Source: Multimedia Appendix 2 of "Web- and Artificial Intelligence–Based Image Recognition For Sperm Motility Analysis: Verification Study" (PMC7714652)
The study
The authors test a smartphone-based home sperm test (Bemaner), in which users film their own semen through a small microscope and microfluidic module and upload the video to a cloud server, where an image recognition algorithm estimates total sperm concentration, motile sperm concentration and motility percentage. These outputs are compared with grades given by a male-fertility expert.

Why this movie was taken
It is one of six example videos illustrating the expert's grading scale, which is based on how much of the field of vision is occupied by motile sperm. The protocol is to leave human semen 30 minutes to liquefy, then hold it between two biochip cups in a space 10 micrometres deep, meant to contain a single layer of sperm. No stain or fluorescent marker is described. There is one panel: a bright, round field of view on a dark background. The donor is deidentified. No clock or scale bar is visible in the frames supplied, and frame interval and magnification are not stated.

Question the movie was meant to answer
Are there motile sperm in this field of vision and, if so, how much of the field do they occupy?

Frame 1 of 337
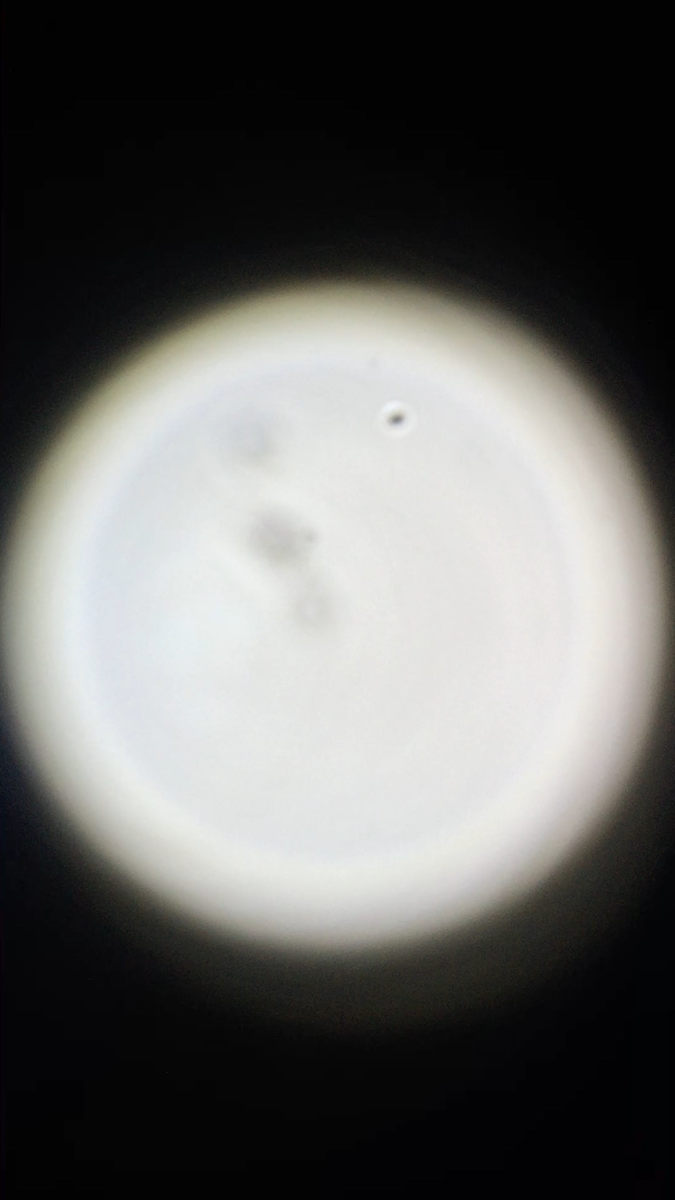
Liquefied human semen is a suspension of sperm in seminal plasma, along with round cells and debris. Each sperm carries its DNA in a flattened head, about 4 to 5 µm long in stained smears (PMC9757014); behind it, the midpiece is packed with mitochondria, and dynein motors along the flagellum's axoneme burn ATP to bend the tail. Fresh semen is a gel of semenogelin, which prostate proteases, chiefly PSA, normally cut within about half an hour, freeing sperm to swim, typically at tens of micrometres per second. Here the 10 µm chamber should confine them to roughly one layer, so the test is simple: do any cells propel themselves, and how much of the field do they occupy?

At the start no recognisable sperm is in view. The one sharp, dark, elongated object is almost certainly not a cell: the same object, with the same size and tilt, recurs in the study's films of other graded samples, so it is dirt in the instrument, as are the blurred shadows. In those films sperm heads are less than half its length and many show a tail, so cells in focus would be recognisable here. One still frame cannot show motility, and one field cannot establish azoospermia.

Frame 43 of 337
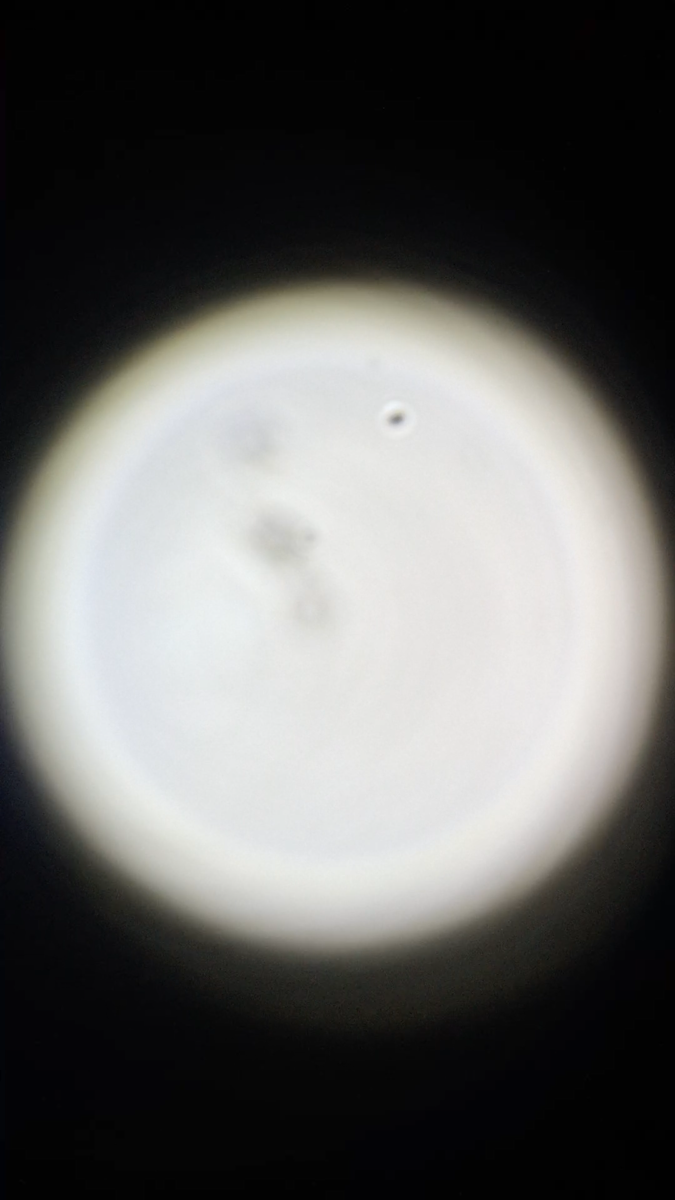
No sperm swims in this field over the interval, and none enters it. A companion film from the same device gives a yardstick: in the grade 1 sample, the fastest sperm followed advances about one head length every six frames. A sperm like that would have covered some seven head lengths here, an obvious displacement. If the phone recorded at 30 frames per second (a guess, as the interval is not stated), about 1.4 seconds have passed and the yardstick is close to 25 µm/s, a reasonable speed for progressive human sperm.

The absence of wobble anywhere is also informative, because a living sperm stuck by its head usually rocks as its flagellum beats. The stillness of the sharp dirt and the shadows says nothing about sperm, or about flow in the chamber, because they belong to the instrument. So far, motile sperm occupy none of this field.

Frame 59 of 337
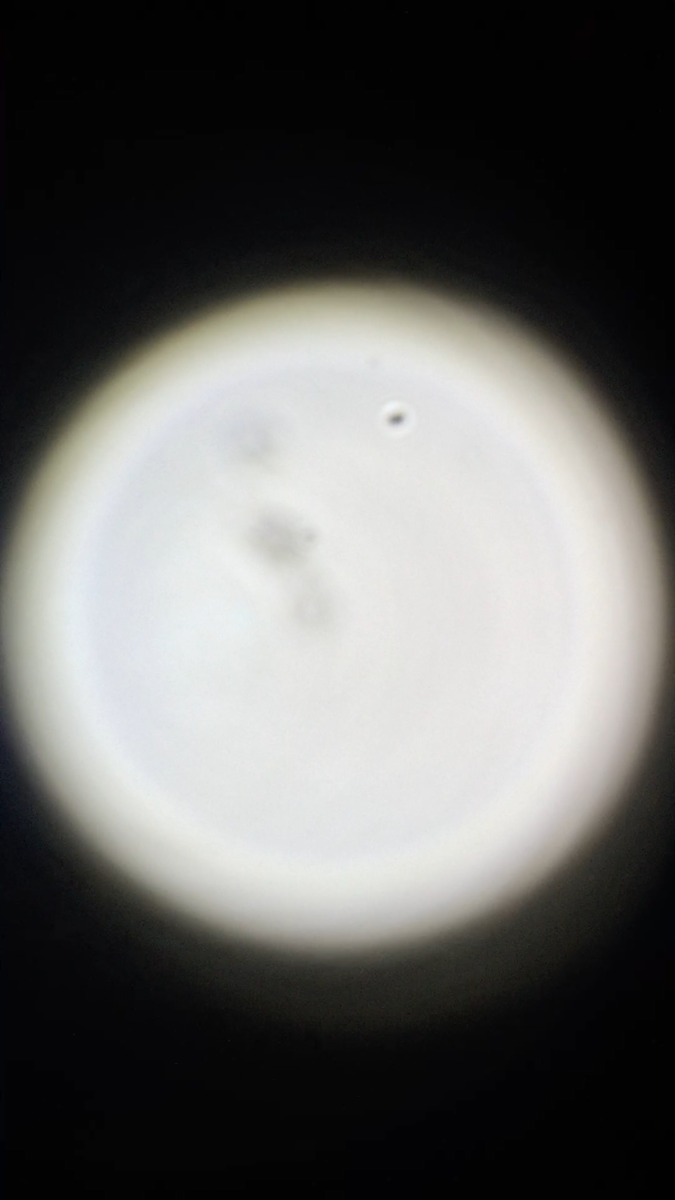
Still no sperm swims here, and no cell enters the field, so motile sperm occupy none of it. The interval is short (about half a second if the phone records at 30 frames per second, a guess), yet a sperm as fast as those in the grade 1 sample would have moved two to three head lengths. Human flagella near body temperature typically beat some 10 to 20 times a second; head-tethered sperm at 37 °C average about 20 (PMC5680276). A sperm held by its head, with working dynein, would therefore pass through several beats in this time and its head should jitter. No such jitter appears anywhere.

This excludes visibly beating cells in focus, but it says nothing about dead sperm or sperm with idle axonemes, which would look as still as the background. Those would have to be recognised by shape, and no head or tail is resolved.

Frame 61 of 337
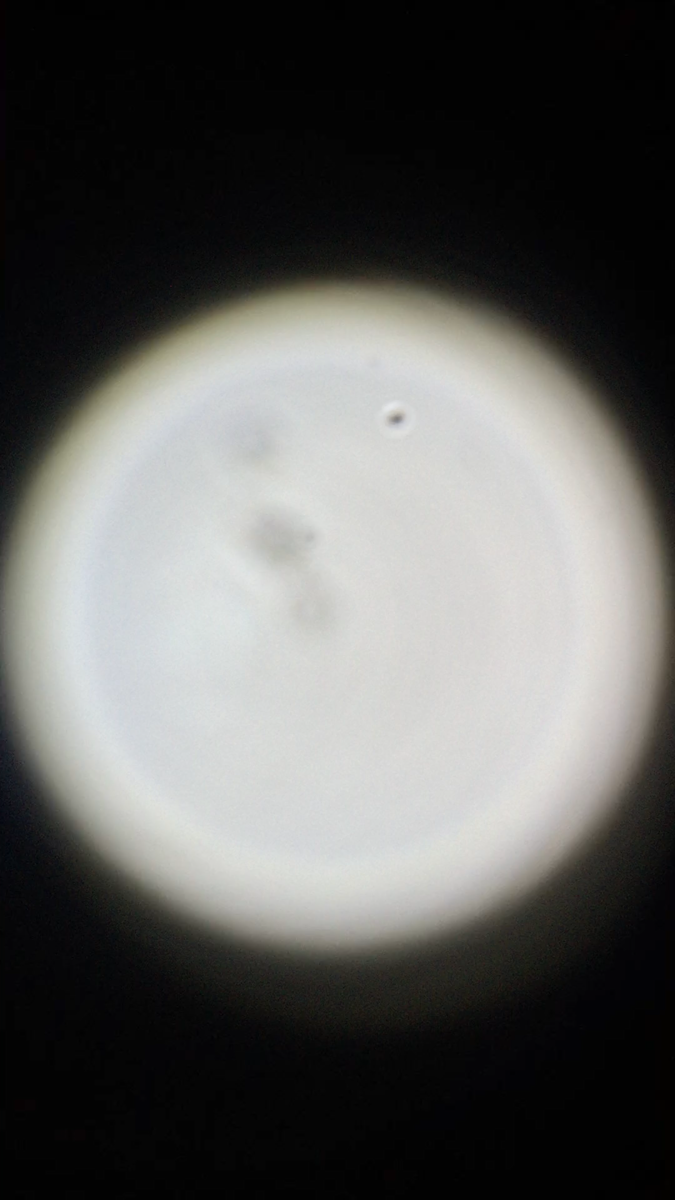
No sperm swims or enters the field over these two frames. The interval itself is a weak test: at a guessed 30 frames per second it lasts about 0.07 s, roughly one flagellar beat, and a sperm swimming at 25 µm/s would advance less than 2 µm, under half a head length. The case against motility therefore still rests on the longer stillness seen earlier.

The tiny speck beside the largest shadow can also be set aside as a cell. It recurs at the same distance and direction from the sharp dirt in the study's films of other samples, so it too belongs to the instrument and not to the semen. The slight dimming affects the whole field together, as a camera exposure change would, and is not cell movement. Motile sperm still occupy none of this field.

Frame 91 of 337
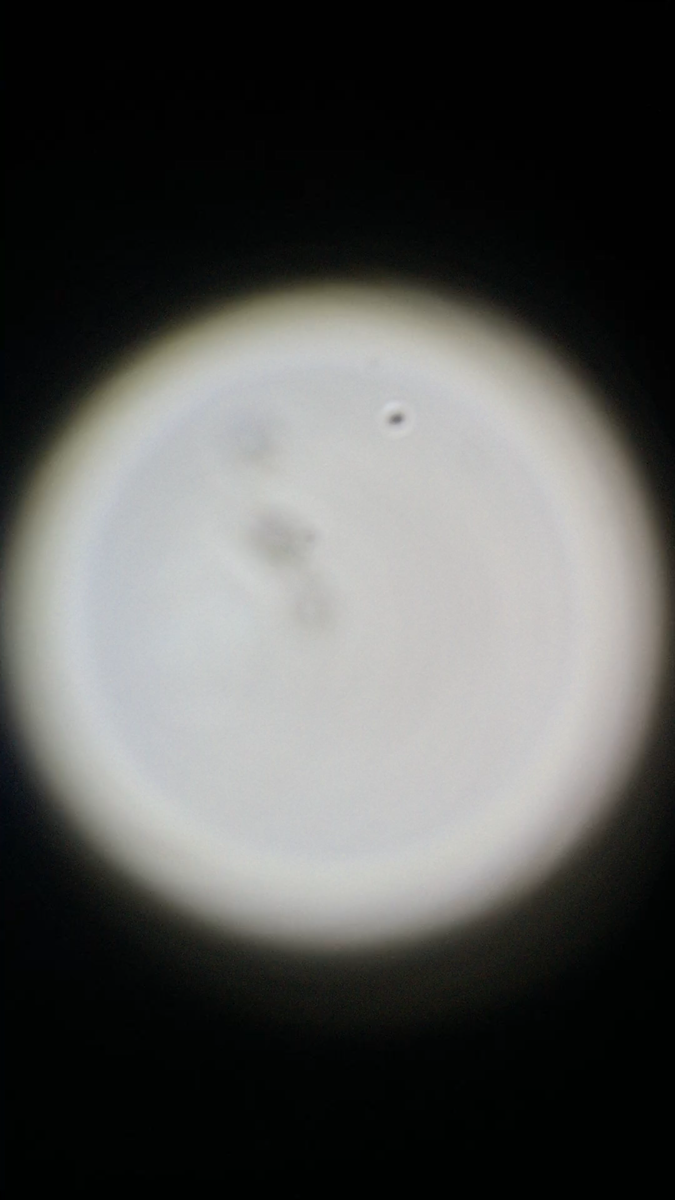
Sperm propulsion is still absent: no cell crosses or enters the field. The whole field dims by about a fifth and then partly recovers. In companion films sperm heads stand out strongly from a similar background, so an even dimming of this size is unlikely to have hidden an in-focus swimmer.

The record now spans 90 frames, about 3 s if the phone records at 30 frames per second (a guess). A sperm keeping the pace of the fastest one followed in the grade 1 film would have travelled about 15 head lengths, roughly a sixth of the field's width, so cells starting just outside the view could have swum in. Their absence suggests that motile sperm are very sparse or missing around this field, provided the sperm layer is in focus, which nothing yet confirms. It cannot say why: low sperm production, a blocked duct, or chance sampling of a sparse specimen would all leave the field this empty. Motile sperm still occupy none of it.

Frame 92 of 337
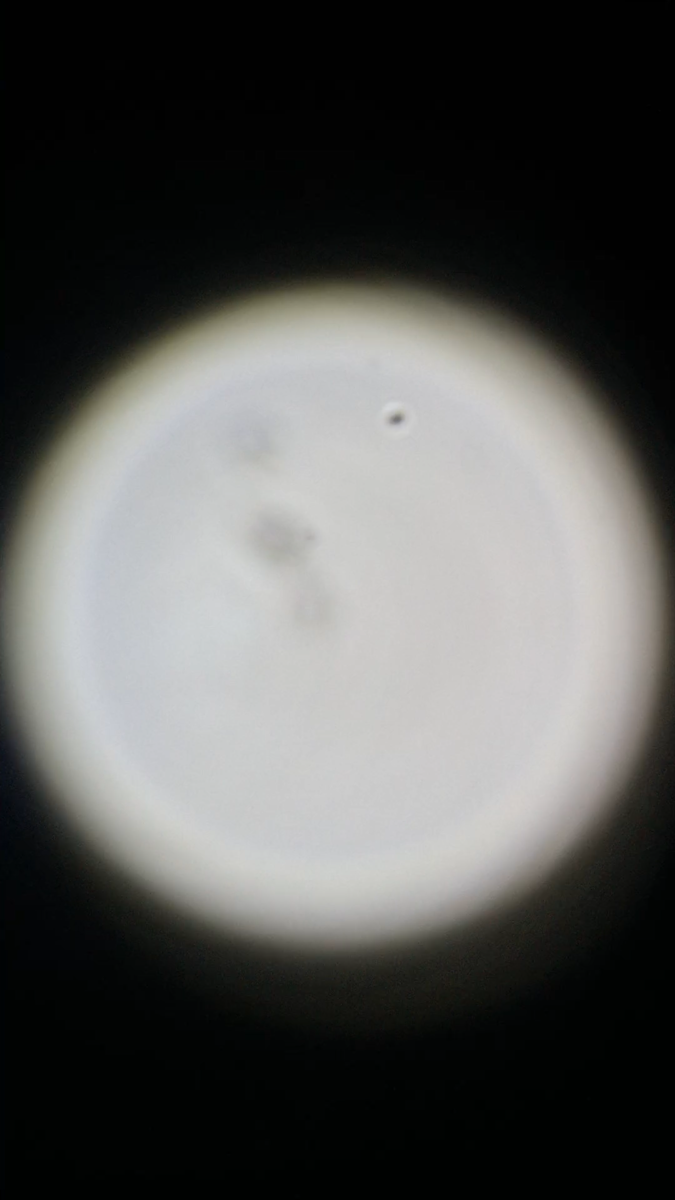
No sperm moves across this single-frame step, and the field stays empty of recognisable cells. At a guessed 30 frames per second, the step lasts about 0.03 s. A working flagellum would complete only part of a beat in that time, and a sperm swimming at 25 µm/s would advance under 1 µm, so this pair adds almost nothing to the case against motility.

The small brightening affects the whole field, so it is an exposure change and not cells moving into focus. Motile sperm still occupy none of the field.

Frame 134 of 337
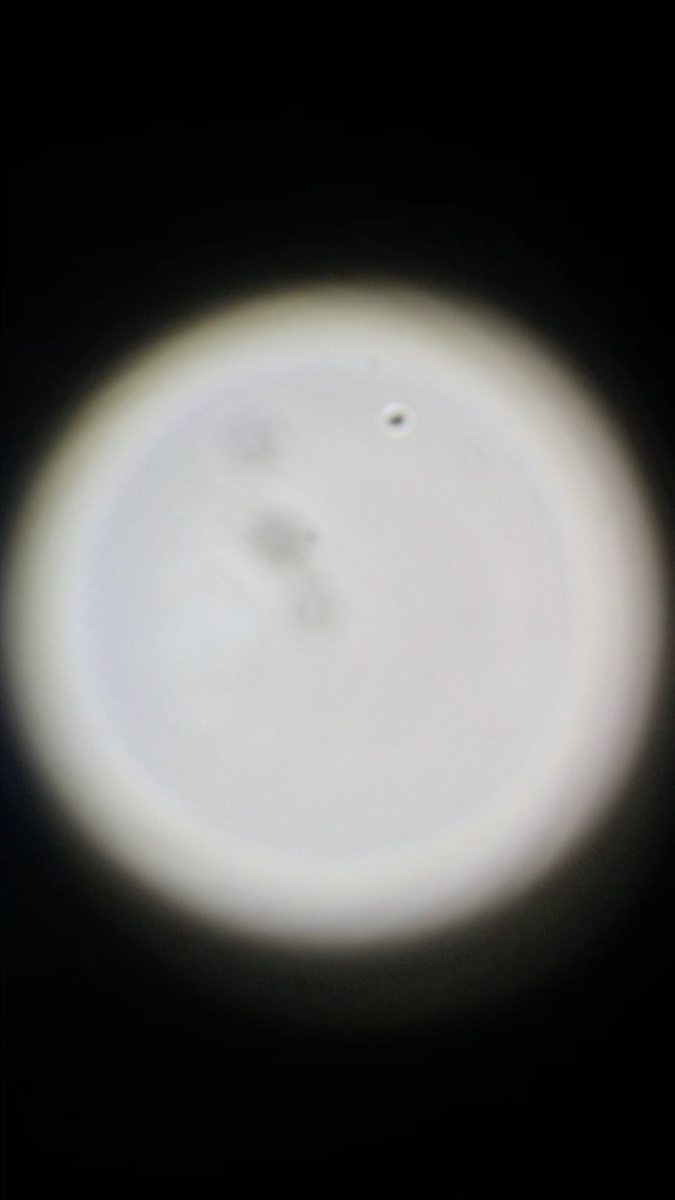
No sperm swims through or into the field in this interval, about 42 frames, in which a sperm as fast as the quickest followed in the grade 1 sample would have covered some seven head lengths. Motile sperm still occupy none of the view.

A second signature of life is also missing. The human sperm head is flattened like a squashed ellipsoid, and as a swimming cell rolls its head blinks between light and dark (PMC10729817). In a companion film crowded with cells, heads switch between oval and round within a few frames. Nothing in this field alternates like that, so no rolling swimmer is present in focus. The dirt and shadows shift very slightly late in the interval, by up to about a tenth of the dirt's length, but the rim of the light shifts too, so this is optical and not drift of cells. The record now spans 133 frames, about 4.4 s at a guessed 30 frames per second.

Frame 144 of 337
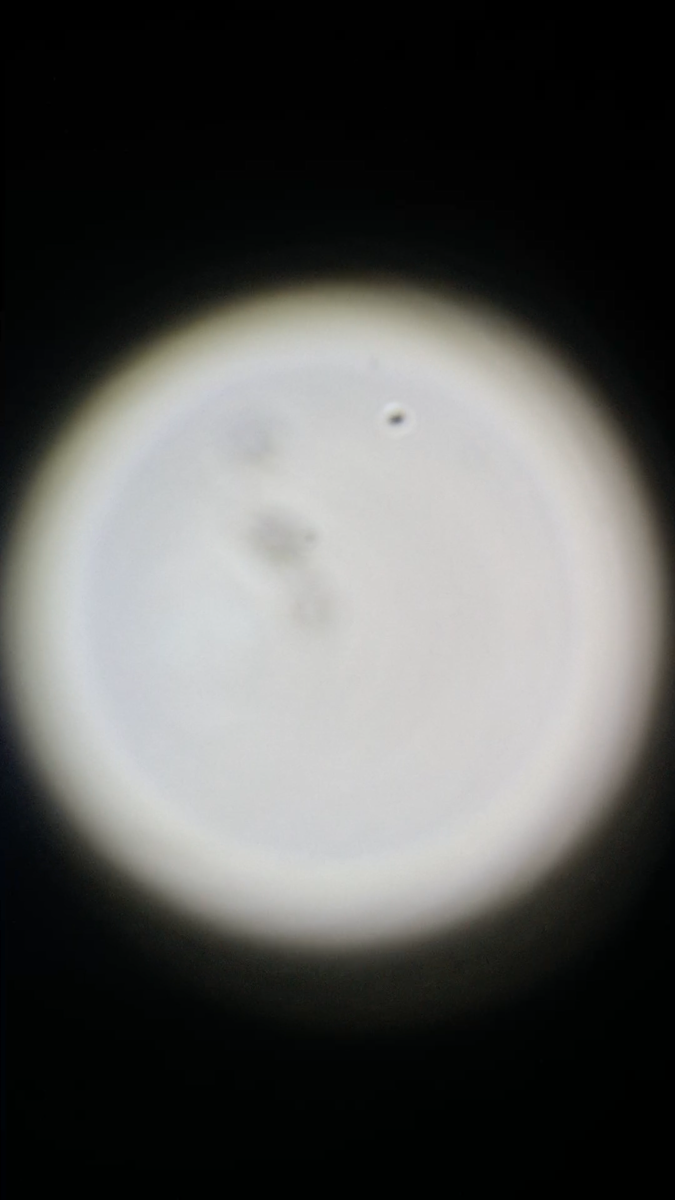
No sperm swims in this interval and no cell enters, so motile sperm still occupy none of the field. Ten frames last about 0.3 s at a guessed 30 frames per second. That is time for a few flagellar beats or about 8 µm of travel at 25 µm/s, so a swimmer in focus would probably have moved by more than its own head length.

The broad shadows are not sperm hidden at another depth: they lie in nearly the same place in films of other samples, so they are dirt on the optics. The chamber's depth matters in another way. In a layer only 10 µm deep, all the sperm lie close to one focal plane, so they should be sharp together or blurred together. An empty view therefore means either that this patch holds no sperm or that the whole layer is out of focus.

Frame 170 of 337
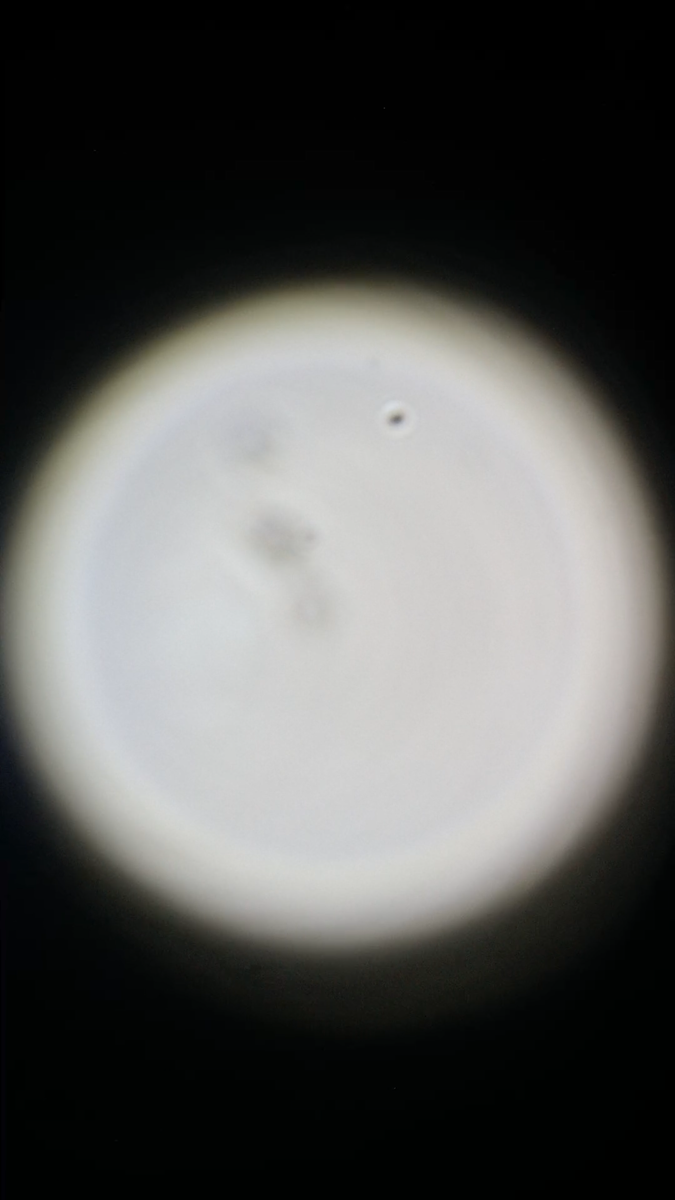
No sperm swims in or enters during these 26 frames (about 0.9 s at a guessed 30 frames per second), so motile sperm still occupy none of the field. A sperm as fast as the quickest followed in the grade 1 sample would have moved more than four head lengths.

Which kind of failure this is depends on focus. If sperm were present but their axonemes were idle, as in severe asthenozoospermia, many still heads should lie in the sperm layer. In companion films still heads and even tails are resolved at this magnification, and here there is not one. If the layer is in focus, the field is short of sperm rather than full of paralysed ones. If it is out of focus, pale still heads could be missed, and that distinction is lost. Only a full count could decide it.

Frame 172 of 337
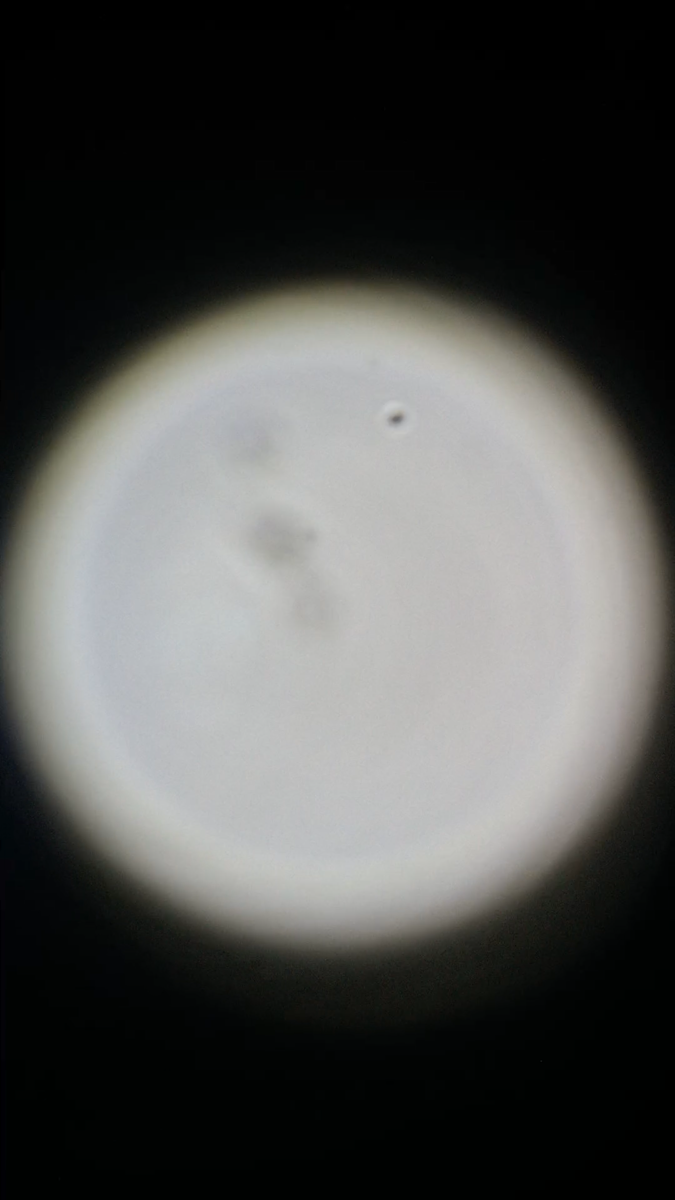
No sperm swims or enters the field over these two frames, so motile sperm still occupy none of the view. At a guessed 30 frames per second this is about 0.07 s, roughly one flagellar beat, so it adds almost nothing to the longer stillness. The abrupt dimming affects the whole field, and so reflects camera exposure.

Seminal plasma has no contrast of its own here, so its presence is assumed. In the companion films the loaded chip betrays itself through fine particles, round cells, scratches or streaks, and sperm glint in the dark surround beyond the bright disc. None of these signs is visible here. A badly focused, poorly filled or absent chip would therefore look much the same as semen lacking sperm. Azoospermia or a very low count remains possible, but telling it from a loading fault would require other fields or a repeat sample.

